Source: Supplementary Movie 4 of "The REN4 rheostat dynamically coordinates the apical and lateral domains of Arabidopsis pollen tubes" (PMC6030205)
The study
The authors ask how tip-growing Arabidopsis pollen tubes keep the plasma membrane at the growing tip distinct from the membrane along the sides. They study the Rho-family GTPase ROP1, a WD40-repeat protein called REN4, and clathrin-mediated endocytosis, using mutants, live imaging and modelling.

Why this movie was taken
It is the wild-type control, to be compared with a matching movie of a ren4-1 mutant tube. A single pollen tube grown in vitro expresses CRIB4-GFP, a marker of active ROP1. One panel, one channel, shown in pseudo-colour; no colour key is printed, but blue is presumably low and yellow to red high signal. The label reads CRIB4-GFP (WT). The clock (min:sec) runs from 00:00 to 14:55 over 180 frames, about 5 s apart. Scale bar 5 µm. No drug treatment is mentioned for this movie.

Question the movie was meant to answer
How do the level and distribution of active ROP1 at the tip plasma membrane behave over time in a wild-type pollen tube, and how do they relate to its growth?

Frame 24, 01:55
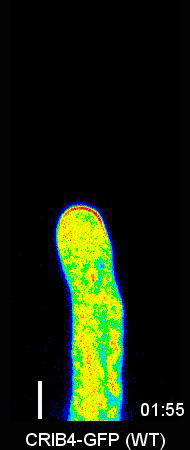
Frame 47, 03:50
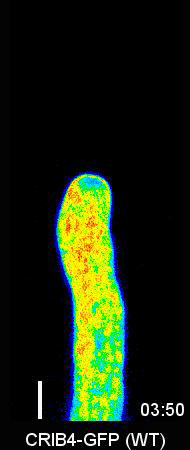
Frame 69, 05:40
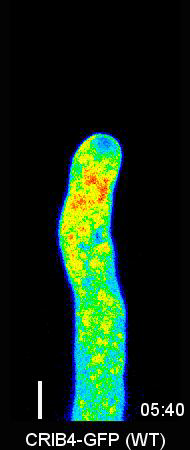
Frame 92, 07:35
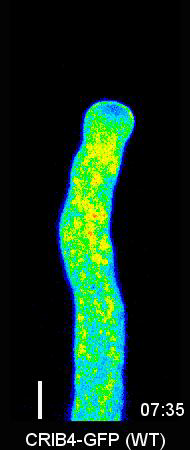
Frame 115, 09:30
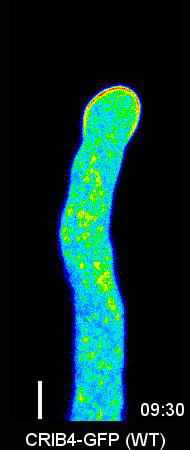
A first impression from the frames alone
Two kinds of cap loss have different outcomes: an abrupt collapse is followed by a new cap, a gradual fade by rapid growth. Frames and notes: the losses at 00:20-00:30 and 10:25-10:30 take 5-10 s, and a cap returns within about 10 s without a burst. The losses toward 03:10 and 13:20 take roughly 50 s, linger on the shoulders and coincide with acceleration. Inference: the first kind may be signalling shutdown with the activating machinery intact, and the second dilution or inhibitor delivery coupled to secretion. If so, cap loss is not one process, and averaging events would hide it. There are only two of each, and a focus change could mimic the abrupt kind.

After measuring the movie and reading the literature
Two speeds of cap loss in pollen tubes
In one slowly growing pollen tube the growth-signal cap twice vanished within 5-10 seconds and partly returned, and twice faded over 45-90 seconds as growth sped up; these look like successive steps of one cycle rather than alternative outcomes, and a faster movie of another tube shows similar quick losses, but that link is not proven.

A pollen tube grows at its tip, where active ROP1 forms a membrane cap. The reader saw two abrupt and two gradual cap losses in one tube and proposed two processes with different outcomes.

What is missing comes first. No neutral membrane marker, calcium signal or trafficking block was available in these tubes, so no cause is tested. There are two events of each kind in one tube.

The losses are real. In 2 of 2 abrupt cases the cap goes in 5-10 s (width 11.6 to 0.7 µm; about 18 to 1.1 µm) and partly returns in 5-15 s. Outline and shank width stay fixed, which argues against a large focus jump. In 2 of 2 gradual cases it takes about 45 and 90 s and runs with acceleration to 2.8 µm/min. Similar sharp dips also occur at frames 99 and 101, near the end of fast growth.

'Different outcomes' does not hold. Neither abrupt loss gives a burst within a minute, but both are followed by fast growth, after about 145 and 185 s, with the slow fade in between. At the second loss a wide steady cap becomes a narrow one over a clear zone while the dome cytoplasm brightens. The order is wide cap, abrupt loss, narrow cap, fade with growth.

Movie 2, another wild-type tube at 1 s per frame, gives a lead. There 12 of 13 falls of active ROP1 take 1-5 s, and the last, before acceleration, 15 s. Sampled every 5 s, they resemble the main movie's losses. Lateral REN4-RFP stays steady. In one ren4-1 tube, late pulses near 16 s persist, out of phase with one flank.

Several results cut against this. The rhythm fails an AR1 test. The main movie shows no stronger fast variation in slow growth. Subapical signal opposes the cap in Movie 2 but follows it in ren4-1. No whole-cap collapse occurs in ren4-1. I therefore hold 'fast losses inside one slow cycle' at about 50%, with a one-off state switch close behind.

The source paper reports rapid removal of ROP1 and REN4, plots the second abrupt loss as one point in Supplementary Fig. 4a, and shows beaded kymographs in Fig. 3. The nearest other opened paper has 17 s calcium spikes in arrested tubes. New here is only the separation of the two speeds and their order. Hwang 2005 could not be opened. Next: 1 s imaging with calcium and a neutral membrane marker over full cycles.

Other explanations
1. State switch, about 38%: removal of the wide cap, rebuilding of the clear zone and a 2.5-3 min run-up to growth. For: 2 of 2 abrupt losses precede growth; brighter dome cytoplasm; narrower cap afterwards. Against: n = 2, first plateau began before the movie, and Movie 2 shows repeated losses without such a switch. It overlaps with the best explanation.
2. Two independent kinds with different outcomes (shutdown versus dilution or inhibitor delivery), about 5%. For: durations differ. Against: both abrupt losses are later followed by growth; secretion and inhibitors untested.
3. Focus change, about 5%. Against: stable outline, steady lateral REN4-RFP, position-dependent phase in Movie 5. For: no neutral marker in the main movie, and the Movie 5 cap and subapical signals move together (+0.86).
4. Display or frame artefact, about 2%. Against: no duplicates. For: saturated palette of assumed order.
Possible driver: calcium spikes at 17.2 +/- 5.0 s in growth-arrested tubes (PMC5853864); untested here.

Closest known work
Nearest: PMC6030205 (source, opened): same tubes, rapid removal, growth relation, and figures that already contain the events. Left as new: only the separation of 1-5 s losses from the slow fade, and the order abrupt loss, narrow cap, fade, growth (2 cycles, one tube).
PMC5853864 (opened, passages): calcium spikes of 17.2 s in growth-arrested Arabidopsis tubes; similar interval and regime, but calcium, not ROP1.
PMC5698331 (opened, passages): CRIB4-GFP and exocytosis feedback; cap lost within 30 min of 50 nM LatB; no fast losses in passages read.
PMC6630365 (opened, passages): review; its reference list includes Hwang 2005 on oscillatory ROP activation. Hwang 2005 was not found or opened and may already cover this. PMC6092427 (not opened): lily growth pulses of 39 s.

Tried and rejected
Large focus jump. Duplicated frames. 'Abrupt loss is not followed by growth': 2 of 2 are, after 145 and 185 s. Strict 12.7 s rhythm: fails AR1 99% limit. Fast rhythm or stronger fast variation during slow growth in the main movie: not found. Membrane-cytoplasm exchange as a general rule: opposite sign in Movie 5, +0.86. Full-cap collapse in ren4-1 at frame 96: only flank retraction. Steady 16 s pulsing through all of Movie 5: no, windows give 21, no clear peak, 35 and 16 s. Movie 3 late REN4 pulses: lateral SD equals apical SD. Dome-centred radial measure replaced by a contour one because the tube tilts.

